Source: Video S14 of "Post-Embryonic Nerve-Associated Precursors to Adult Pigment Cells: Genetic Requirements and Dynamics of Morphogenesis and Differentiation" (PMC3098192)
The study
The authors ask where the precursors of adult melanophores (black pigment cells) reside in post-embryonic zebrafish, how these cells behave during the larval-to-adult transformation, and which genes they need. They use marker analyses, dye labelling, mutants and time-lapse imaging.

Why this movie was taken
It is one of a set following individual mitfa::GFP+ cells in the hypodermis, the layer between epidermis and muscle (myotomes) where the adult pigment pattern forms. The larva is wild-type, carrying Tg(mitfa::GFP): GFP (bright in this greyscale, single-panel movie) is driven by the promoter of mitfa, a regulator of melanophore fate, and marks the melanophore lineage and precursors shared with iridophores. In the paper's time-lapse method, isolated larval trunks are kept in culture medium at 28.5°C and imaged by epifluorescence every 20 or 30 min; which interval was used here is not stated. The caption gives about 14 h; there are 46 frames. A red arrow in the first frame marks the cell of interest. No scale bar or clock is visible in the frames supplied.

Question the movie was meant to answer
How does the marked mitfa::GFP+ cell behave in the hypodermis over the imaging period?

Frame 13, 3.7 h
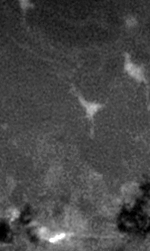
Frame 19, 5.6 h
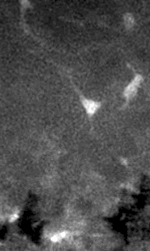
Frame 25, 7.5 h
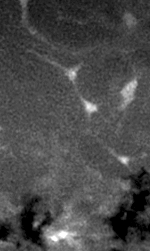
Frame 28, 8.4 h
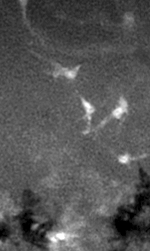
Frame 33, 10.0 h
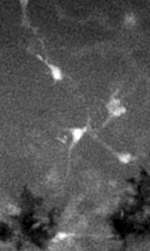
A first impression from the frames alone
A branched process outlasts mitotic rounding, and one daughter then occupies its fork. Seen: at 5.9 h the mother is compact and bright, yet a faint fork remains where her arm ended. At 6.2 h two bodies lie end to end on the arm's axis, and by 7.2 h one sits at the fork while the other stays near the mother's site. Established: many cells retract onto thin fibres at mitosis, and interphase shape can bias division orientation. Inference: the progenitor carries a memory of its polarity through division, so that one daughter inherits a ready-made route and the two disperse from the start. The background says nothing about division axis or process inheritance. This is one division, so the alignment could be chance.

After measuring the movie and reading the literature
Dividing pigment precursor's daughter moves onto mother's branch point
When one young pigment cell in a zebrafish larva compacted and divided, a faint fork near the end of its longest arm was still visible, and about an hour and a quarter later one daughter sat on that fork; in the only other division that could be scored the arms vanished at rounding and no daughter took the longest one.

The tests that matter most for the mechanism could not be run or went against it. Nothing here cuts the arm or labels the spindle, and only two divisions could be scored. The persistent fork and the daughter's arrival on it are seen in one of the two.

In that one (S14), a branched precursor sends a thin arm up-left with a faint, intermittent fork about 35 px away. In frame 20 the cell is compact and bright and the fork stands out: z 7.4 against a highest null of 1.9, and 10.7 by a line test. Its pattern matches frames 11, 15 and 21-23 above every background patch, and frames 16-19 less well. One frame later two bodies lie along a bright, continuous arm. By frame 24 one body is on the fork and the other is within a few pixels of the mother's centre.

Several measurements temper this. Compaction is partial, aspect ratio 1.42. In frame 20 the link from fork to body is borderline (z 2.2), while the stretch toward a neighbouring GFP+ cell is clearer (z 3.5); the right prong is not detected in frame 19. So the fork may belong to, or be shared with, the neighbour. I still favour the mother's own arm, because the link is strong one frame later and in frames 24-27 the two cells' processes run as separate lines. The daughters do not disperse from the start: the upper pauses at the fork and the lower stays until about frame 29-30. The axis match, about 15 degrees, would arise by chance in about one division in six, or more with three arms.

The S13 division, in an erbb3b mutant and so not a clean control, does not repeat it. Both arms are undetectable in the round frame 9. Signal returns at the same sites within one or two frames, but no daughter takes the dominant upper arm, and the first axis is about 60 degrees from it.

Source Figure 7F shows this same division, without the compact frame and without comment on axis or processes in the text I read; Figure 9 plots only how often cells divide. Process retention followed by migration along the tracks is reported in skin mesenchyme, shape-preserving mitosis in zebrafish neural crest, and retraction fibres as shape memory in culture. What is left is one example in a new cell type: a new case of a known kind, of modest interest.

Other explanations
1. The fork belongs to, or is shared with, the upper-left GFP+ cell, whose process runs nearby. For: in frame 20 the fork-to-upper-left stretch is z 3.5 and the fork-to-body stretch only 2.2. Against: fork-to-body signal is 14 one frame later, and in frames 24-27 the two cells' processes run as separate lines. About 22%. The daughter would then have moved along a neighbour's process.
2. Full retraction and rapid regrowth along a persistent tissue path. For: S13 does this, with both arms gone at rounding and signal back at both sites within one to two frames. Against: the S14 fork is visible in the compact frame. About 13%, and it may combine with rival 1.
3. Chance alignment of the axis. For: one case, 15 deg tolerance, three arms; in S13 the first body axis (26-33 deg) is about 60 deg from the dominant upper arm. Live against any orientation claim; it does not remove the fork.
4. Noise, drift or repeated frames. Rejected.

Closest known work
Nearest: PMC10553821 (opened in passages). In mouse and chick skin, mesenchymal cells usually lose projections and round at division, but 'several instances of retention of major cellular processes, followed by migration along their tracks' were seen, and newborn cells disperse rapidly. Same behaviour in skin; different species and cell type. What is left as new is one example in a post-embryonic zebrafish mitfa::GFP+ precursor, with a body settling on a branch point.
PMC7619237 (opened in passages): elongated cells, including zebrafish trunk neural crest leaders and endothelial tip cells, keep pre-mitotic shape and processes through mitosis. Same principle in a related lineage; this cell does compact. Its Methods mention mouse melanoblast movies, whose result I did not see.
PMC7614879 (opened in passages): retraction fibres guide the spindle, store a 'memory' of interphase shape and guide respreading; cultured cells. The first reader's mechanism, already stated.
PMC9214262 (opened in passages): zebrafish neural crest leaders yield a distal leader and a proximal follower.
PMC4610218 (opened in passages): tip-cell filopodia persist while the body rounds.
PMC7521479, PMC4910015, PMC5290330: seen only in search results.

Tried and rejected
A first fork script failed and was rerun. Added on checking: line tests of fork ownership, frame-20 pattern correlation, and the same line test on S13. They strengthened the presence of the fork and weakened its ownership and repeat. Drift, repeated frames and noise were rejected. Unequal daughter size was dropped because the GFP difference largely fades. My earlier statement that the upper-left-to-fork stretch is very weak in frame 20 is withdrawn: the line test finds it (z 3.5). S4, S5, S6 and S16 gave no scorable mitfa::GFP+ division; S16's marked divisions are of melanised cells.

